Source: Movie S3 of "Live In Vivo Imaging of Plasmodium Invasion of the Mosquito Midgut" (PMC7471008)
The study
The authors film malaria parasites in the midgut of whole, live, blood-fed Anopheles gambiae G3 females (head, legs and wings removed), by confocal microscopy through the abdominal cuticle, to follow ookinetes (the motile parasite stage) and the response of midgut cells.

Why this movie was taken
It is one of the example movies for the ookinete tracking analysis. Red is Plasmodium berghei expressing mCherry; rounded parasites were presumed to be zygotes and not tracked. Green is the midgut epithelium, labelled by feeding the mosquito CFDA-SE, a live-cell dye. Top panel: XY view; bottom panel: XZ view (a side view through depth). Z-steps were 1 µm. Invasion imaging began about 22 h after the infected blood meal, at room temperature (22°C). Stacks were taken every 30 s according to the methods, but the 116 frames cover 0:00:00 to 3:59:00 on the printed clock, so the movie probably skips time points. Scale bar 5 µm.

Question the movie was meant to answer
How does an ookinete move over the imaging period, and where is it relative to the midgut epithelium?

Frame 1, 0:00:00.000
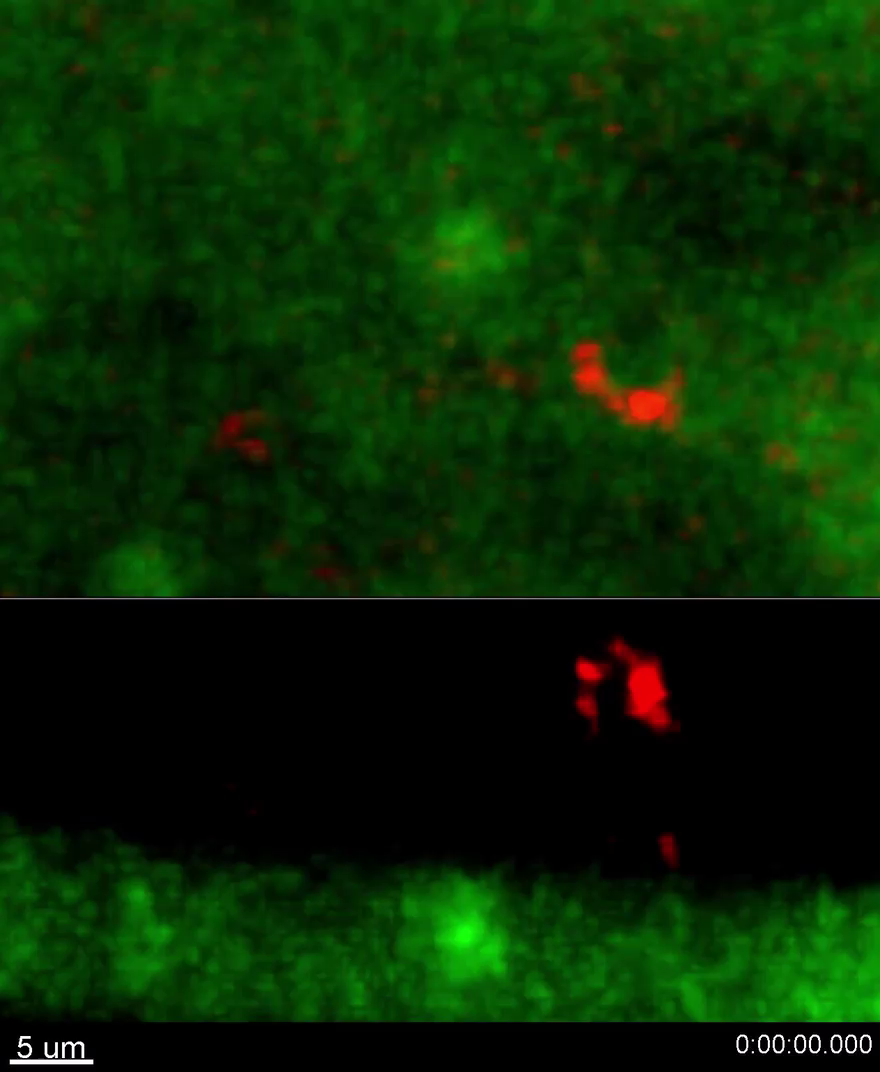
The system is the moment when a malaria parasite meets the mosquito gut wall. After an infected blood meal, Plasmodium berghei gametes fuse in the lumen, and the zygotes mature into ookinetes, crescent-shaped cells that glide using an actin-myosin motor beneath their surface membrane. From other work, an ookinete must leave the blood mass, cross the chitinous peritrophic matrix, then traverse an epithelial cell to reach the basal lamina, where it becomes an oocyst. Invaded cells are typically damaged and extruded. This recording asks how one ookinete moves, and where it is relative to the epithelium.

At the start, the mCherry parasite has not entered the epithelium: in side view its main body lies several micrometres from the CFDA-SE-labelled layer, so its overlap with the cells from above is only projection. Its bent, elongated outline, roughly 8 µm across, fits a curved ookinete better than a round zygote. The dark space is probably the lumen, with unlabelled blood and matrix, though neither is visible. A small mCherry patch near the epithelial surface could be parasite material or another, weakly detected parasite. The epithelium forms a continuous layer; its brighter patches show uneven dye retention, not necessarily injury. One frame cannot show whether the parasite is gliding.

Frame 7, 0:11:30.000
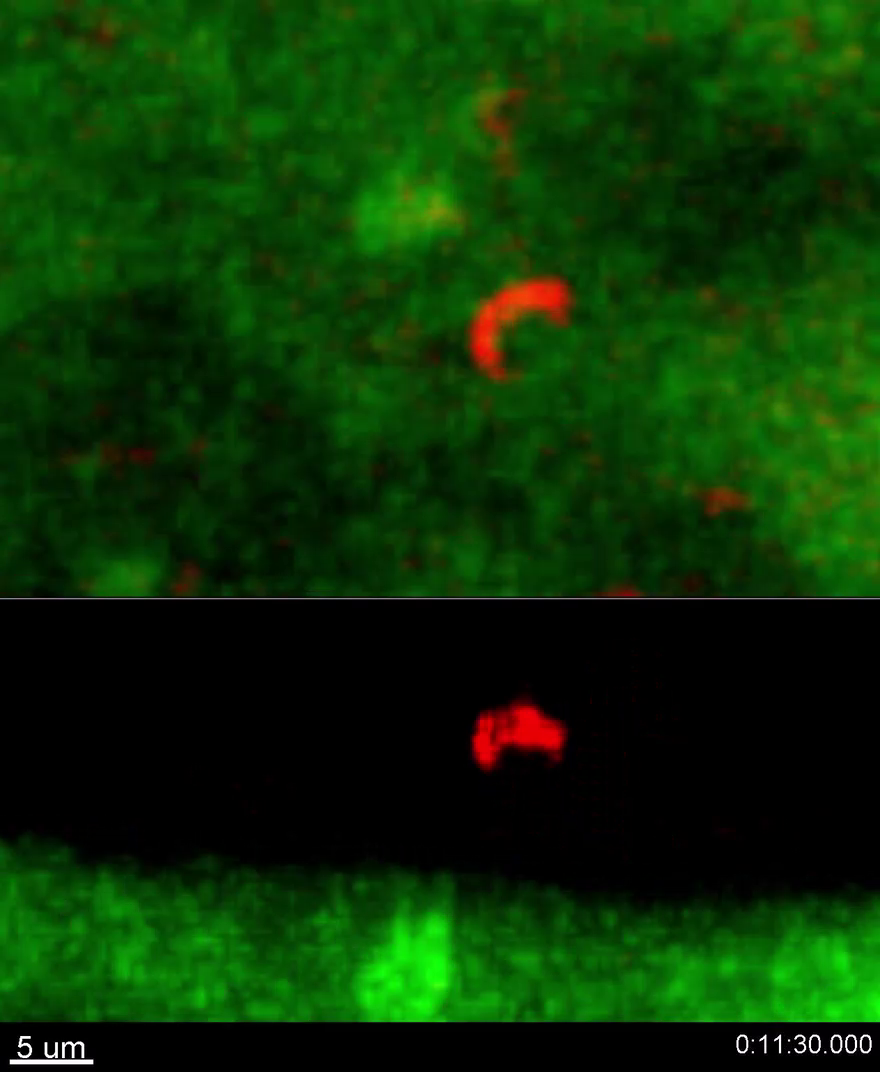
The parasite is behaving as a live, motile ookinete, but it is turning near the gut wall rather than invading it. By 1:30 it stands nearly upright, a rod about 10 µm long with one end within a micron or two of the epithelium. It then tips over, and by 5:30 it lies roughly parallel to the surface as a crescent. From 3:30 onward the crescent turns steadily clockwise as viewed from above, staying almost in place relative to the bright epithelial patch. Ookinetes elsewhere glide in circles along their own curvature, so this is probably motor-driven circling; pivoting about an attached end could look similar.

The whole gut also shifts, accounting for about half of the parasite's roughly 8 µm sideways displacement. At 11:30 a gap of about 6 µm remains, so the close approach did not become entry, perhaps because the unseen peritrophic matrix blocked it. The small mCherry patch does not persist in one place, which weakens the case for a second parasite.

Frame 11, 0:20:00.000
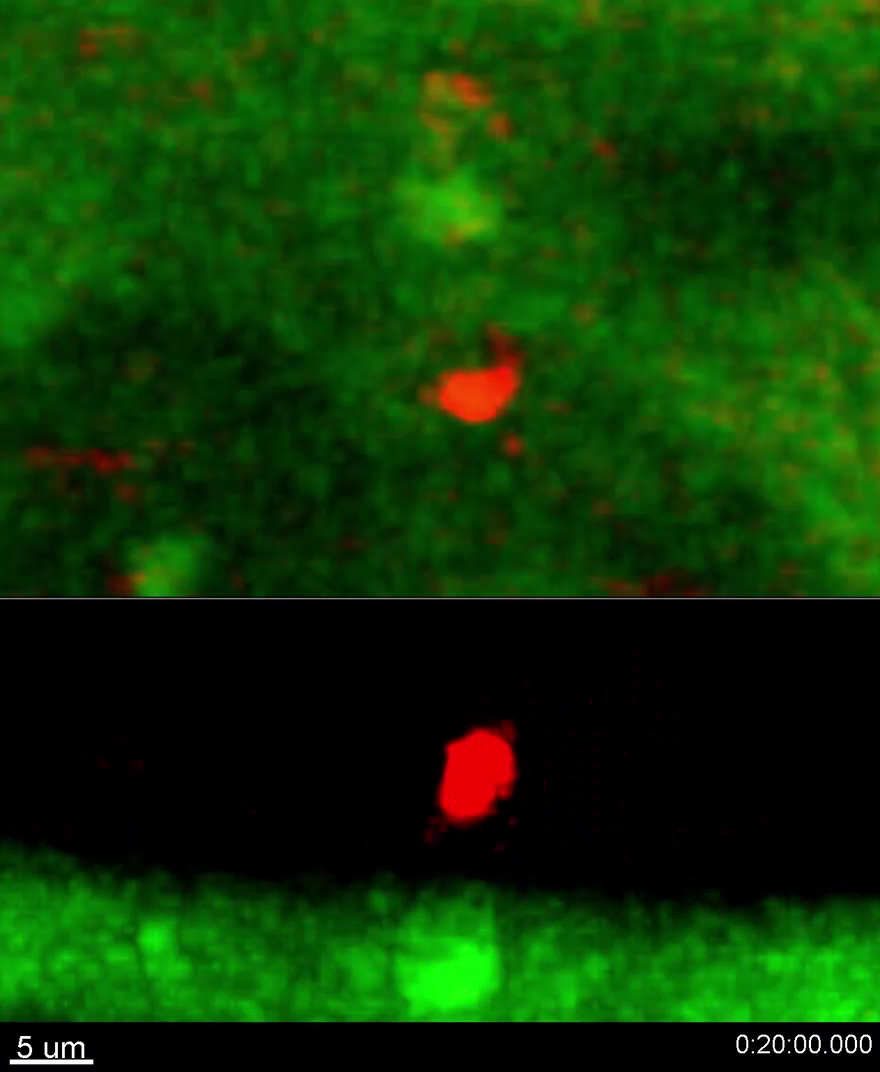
The ookinete keeps circling clockwise and then gathers into a compact body beside the gut wall, still without entering it. It holds its thin crescent until 14:00, and by 16:00 most of its mCherry sits at the far side of the arc with only a faint tail behind. By 18:00 the body has swung further round, and it changes little afterwards. This progress along a curved path favours motor-driven gliding over drift, especially as the epithelial patch shifts a different way.

In side view the body is now a thick oval about 6 µm tall. Simple upright tilting should look longer and thinner, so the cell is probably coiled or partly end-on, perhaps turning in a spiral, a mode described for ookinetes in other work. True rounding up is also possible. The same mCherry packed into less space could explain its brightness.

The gap to the epithelium narrows from about 6 to 4 µm. Small mCherry fragments on that side may be a thin cell end, but none enters the CFDA-SE layer, which stays intact.

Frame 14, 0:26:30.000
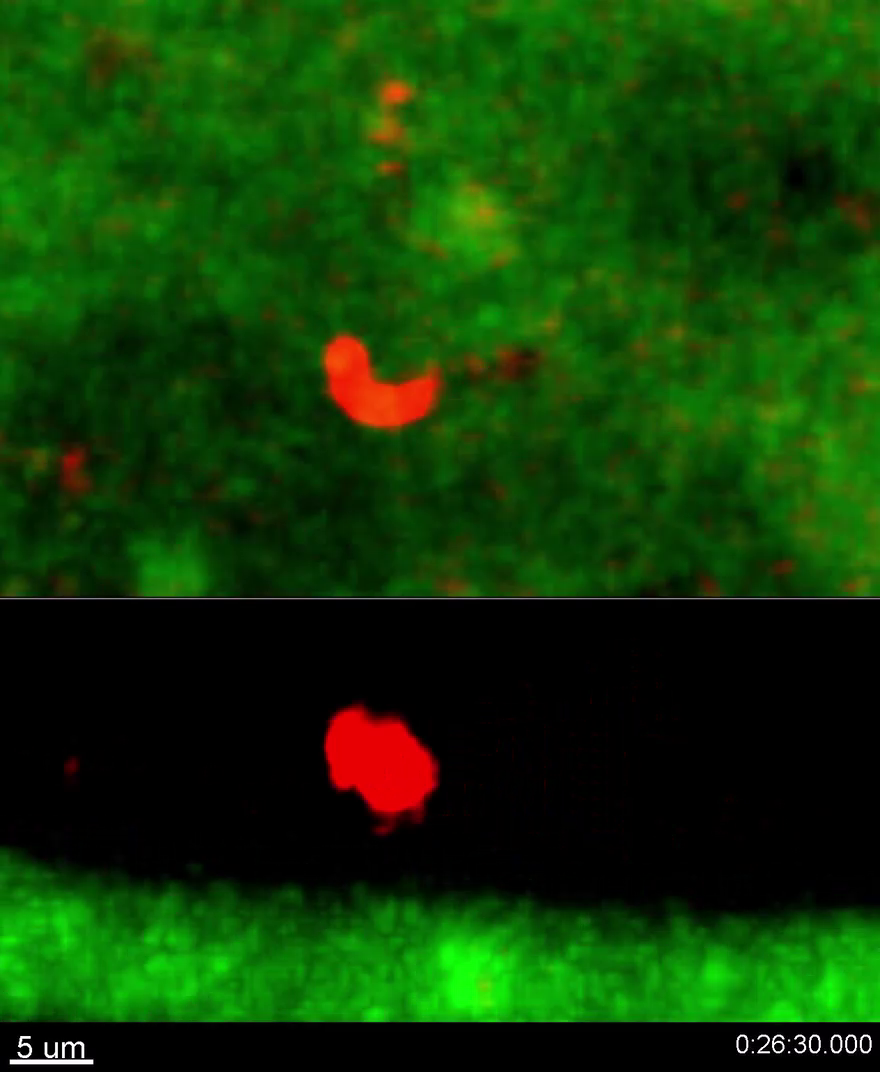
The ookinete uncoils and glides on along the gut wall, still outside the epithelium. At 22:00 and 24:00 its body slants, with the end that will lead pointing down toward the CFDA-SE layer, and it advances only about 2 µm. By 26:30 it has moved nearly 4 µm further and reopened into a U-shaped crescent. The leading end has swung clockwise and now lies on the side away from the epithelium. Turning in depth while advancing fits a helical path, probably driven by the actin-myosin motor. Passive drift is a poor explanation, since the bright epithelial patch shifts slightly the opposite way.

The reopened crescent argues against the true rounding up I left open earlier; the compact shape was probably a coiled or partly end-on view. About 4 µm still separates the main body from the intact epithelium, so the downward tilt led to no entry. Faint mCherry remains near the spot it left, possibly shed material or background, since it is absent in side view.

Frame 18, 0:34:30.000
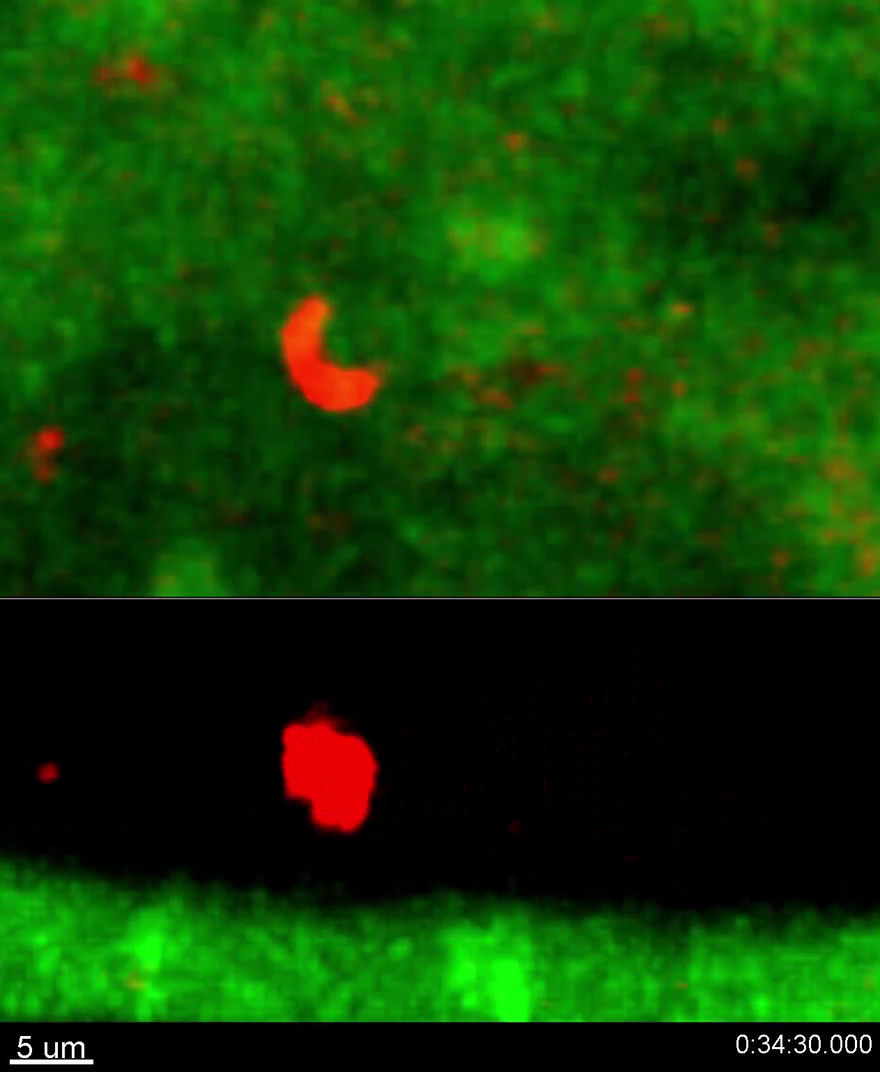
The ookinete keeps crawling along the gut wall with its leading end forward and its curved shape intact, still outside the epithelium. It moves in small, steady steps, totalling about 3.5 µm in 8 minutes. Meanwhile the epithelium shifts about 1 µm the other way, so relative to the tissue the cell covers about 4.5 µm. The crescent also swings another 25° or so clockwise, now opening more sideways. Advancing while turning the same way as before fits motor-driven gliding along a drifting arc rather than pivoting about a fixed end.

At roughly 0.4 to 0.6 µm per minute, the cell is slow: ookinetes reach about 5 to 10 µm per minute in gels and about 7 in an explanted midgut (PMC4286792). Views two minutes apart record only net movement, but the nearly unchanged shape argues against fast loops hidden between them. Temperature is an unlikely cause, since those gel parasites were grown at 19°C and filmed at room temperature, so surrounding blood or peritrophic matrix may be resisting this one.

In side view the trailing part sits nearest the epithelium, about 4 µm away, so the parasite is travelling alongside the wall, not boring in. Axial blur probably exaggerates its thickness. The CFDA-SE layer stays continuous.

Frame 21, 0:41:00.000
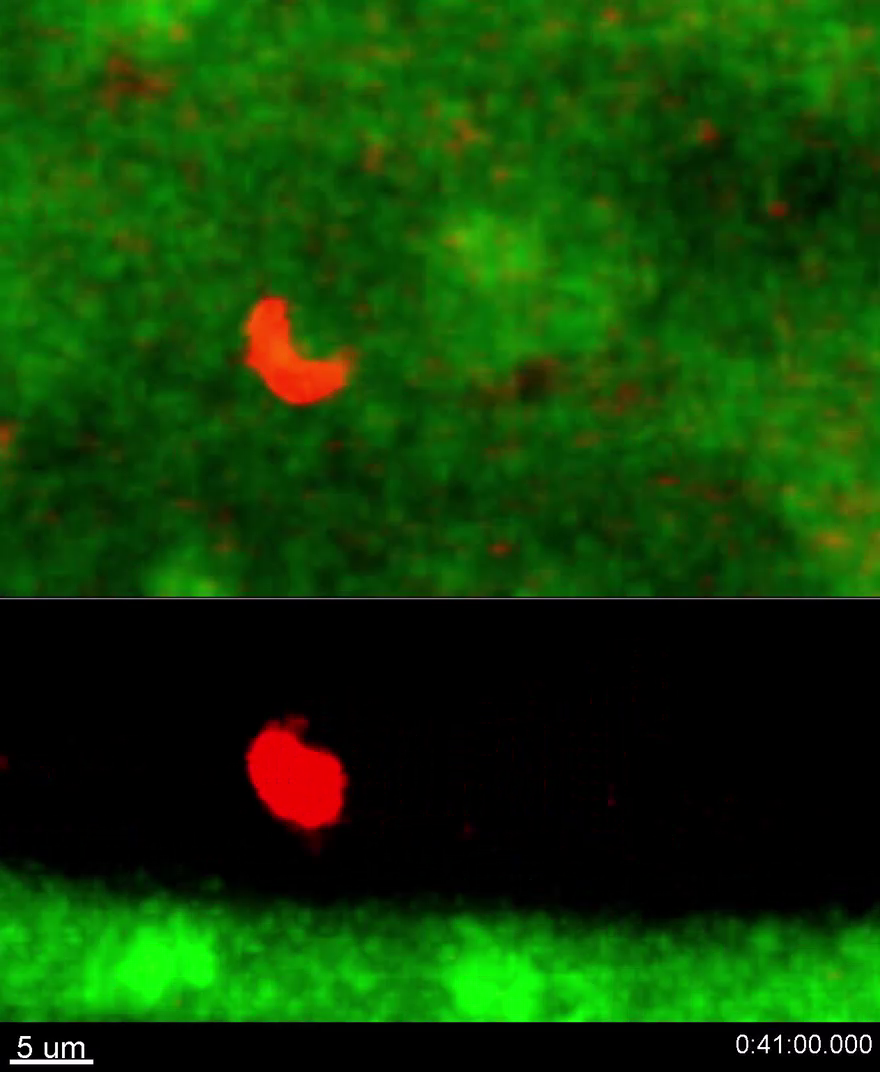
The ookinete has almost stopped turning and now shifts along the gut wall with its crescent nearly fixed, which looks more like being carried than gliding. It moves about 2 µm in 6.5 minutes, roughly 0.3 µm per minute, while the epithelium shifts only about 0.5 µm. A small mCherry speck lying ahead of it at similar height moves the same way, nearly 3 µm by 39:00, and is then lost at the edge of the field. It runs faster than the parasite but in the same direction, which suggests that unseen blood or peritrophic matrix is sliding past the wall and taking the cell along less quickly, though slow gliding could still contribute.

This weakens my earlier dismissal of drift: opposite epithelial movement does not exclude flow in the lumen. The earlier turning remains the better evidence for motor activity.

The trailing part still tilts toward the epithelium, about 4 µm away, so nothing suggests entry. The side view sums the whole depth of the field sideways, so a brighter CFDA-SE patch beneath the parasite there belongs to tissue near the edge of the field, well away from it; it does not mark a response to invasion.

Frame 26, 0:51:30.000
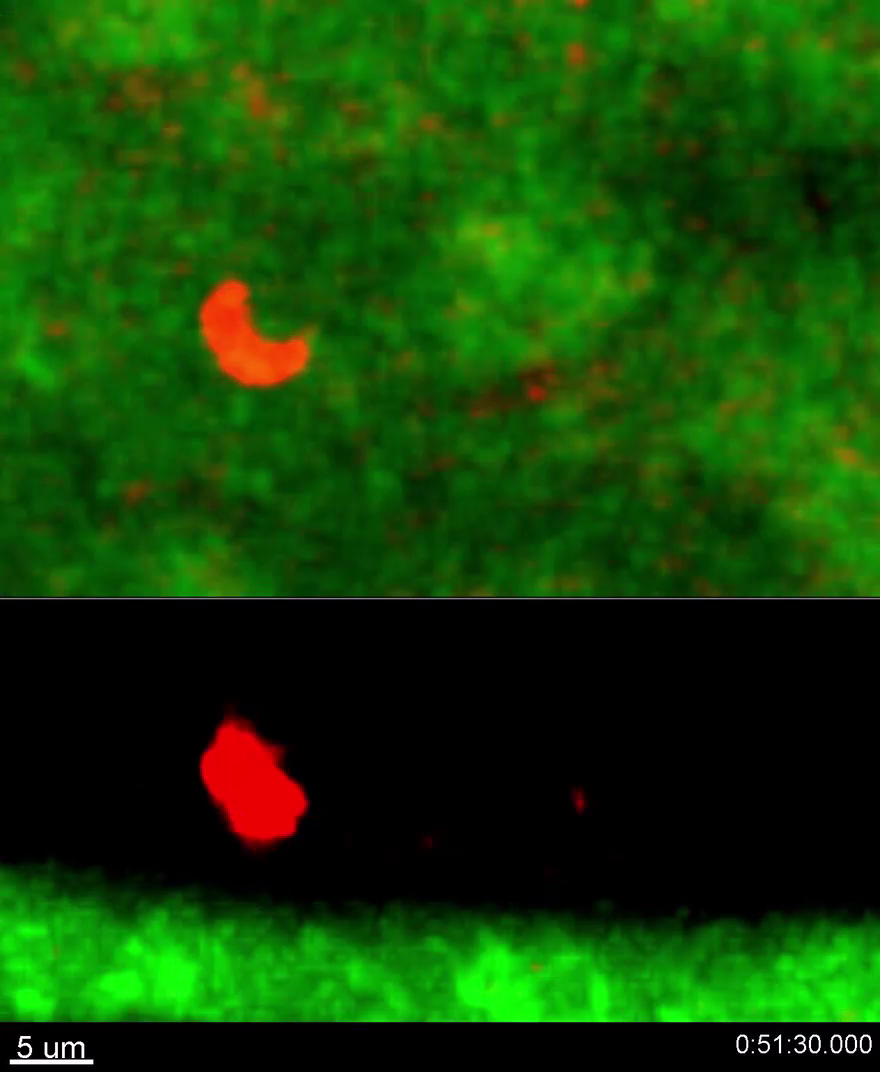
The ookinete is now probably being carried along the gut wall more than it is gliding. It moves nearly 3 µm in 10.5 minutes, about 0.25 µm per minute, with its crescent facing the same way throughout. A cell this tightly curved would be expected to rotate noticeably if it glided that far along its own arc. Two mCherry specks roughly 10 and 20 µm behind it also shift 2 to 2.5 µm the same way, while the bright CFDA-SE patches stay almost still. This extends the shared motion seen before: a stretch of unseen luminal material, perhaps blood or peritrophic matrix, seems to be sliding past the epithelium with the parasite held in it. My earlier gliding speed of 0.6 µm per minute may therefore include some carriage.

In side view the body remains slanted, and its gap to the epithelium narrows only slightly, to just over 3 µm. The nearer speck also sinks slightly, so this need not be active approach. The far end briefly projects at 49:00, perhaps as a small flexing movement, but the parasite makes no entry.

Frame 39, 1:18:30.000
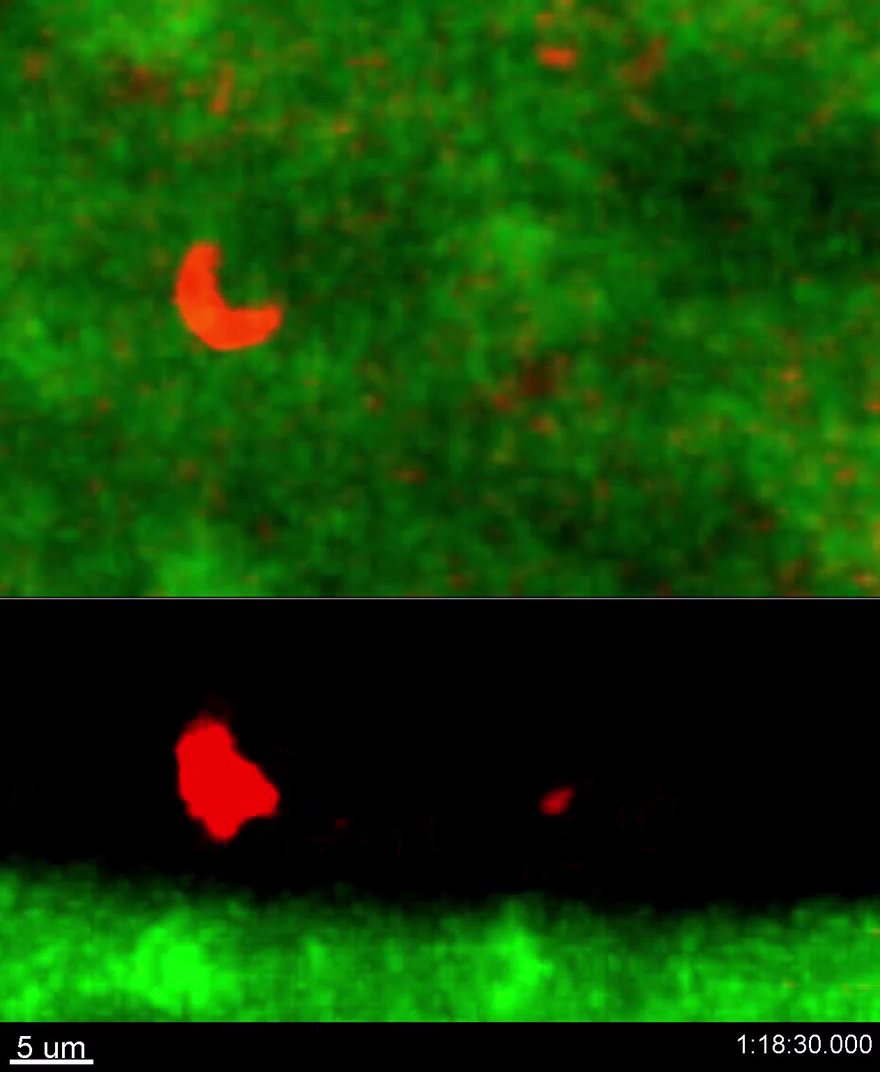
The ookinete has nearly stalled beside the gut wall. It shifts only about 3 µm in 27 minutes, roughly 0.1 µm per minute and less than half its previous rate, while its crescent keeps the same shape and facing direction. For a cell that earlier swept through large turns, this suggests motor-driven gliding is now weak, blocked or paused. Retained mCherry and an intact outline give no sign of lysis, but cannot show that the cell is still active.

Carriage explains only part of the movement. Along the axis shared with the side view, a distant mCherry speck moves about 1.5 µm with the parasite, and both slow after about an hour, as if the unseen luminal material is settling. The parasite's other 2 µm or so has no clear match in the speck or epithelium, so uneven flow or feeble crawling remains possible.

The gap to the CFDA-SE layer stays near 3 µm. Tiny mCherry projections toward the epithelium come and go without lasting advance, so they are not evidence of probing or entry.

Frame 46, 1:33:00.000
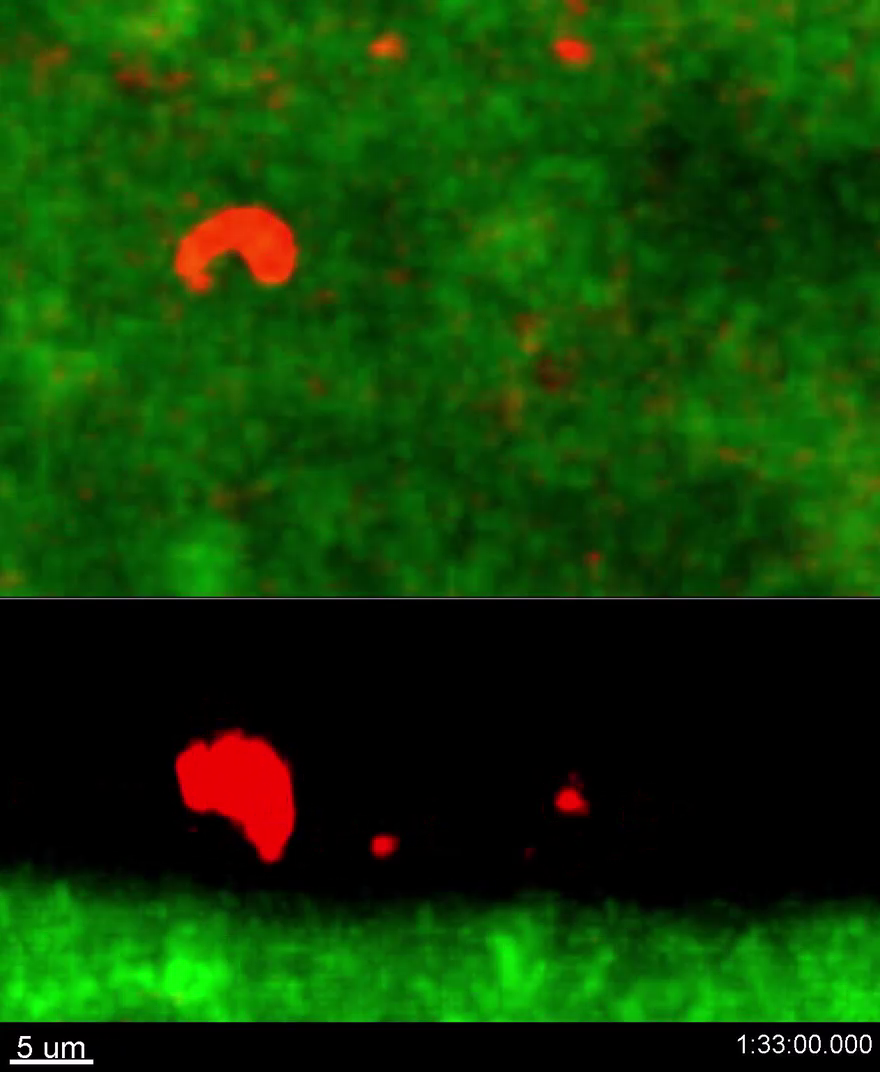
The ookinete has resumed active gliding, so its near-stall was a pause rather than loss of motility. Until about 1:26:30 it barely changes. By 1:29:00 the crescent has begun to turn, and by 1:33:00 it has swung about 130° clockwise as viewed from above. One end sweeps forward around the arc, while the trailing end now lies roughly where the middle of the body had been. A cell following its own curve this way is probably pulling itself along with its surface-adhesin and actin-myosin machinery, at roughly 1 µm per minute along the arc. The epithelial patches and a distant mCherry speck shift only about 1 µm, so carriage cannot explain the turn.

In side view the leading end now dips to about 2 µm above the CFDA-SE layer, while the trailing end stays higher. This tilt fits a helical path or a renewed approach. A similar dip earlier led nowhere, and the epithelium remains uncrossed. What released the pause is not visible; loosened surroundings or intermittent adhesion are possible.

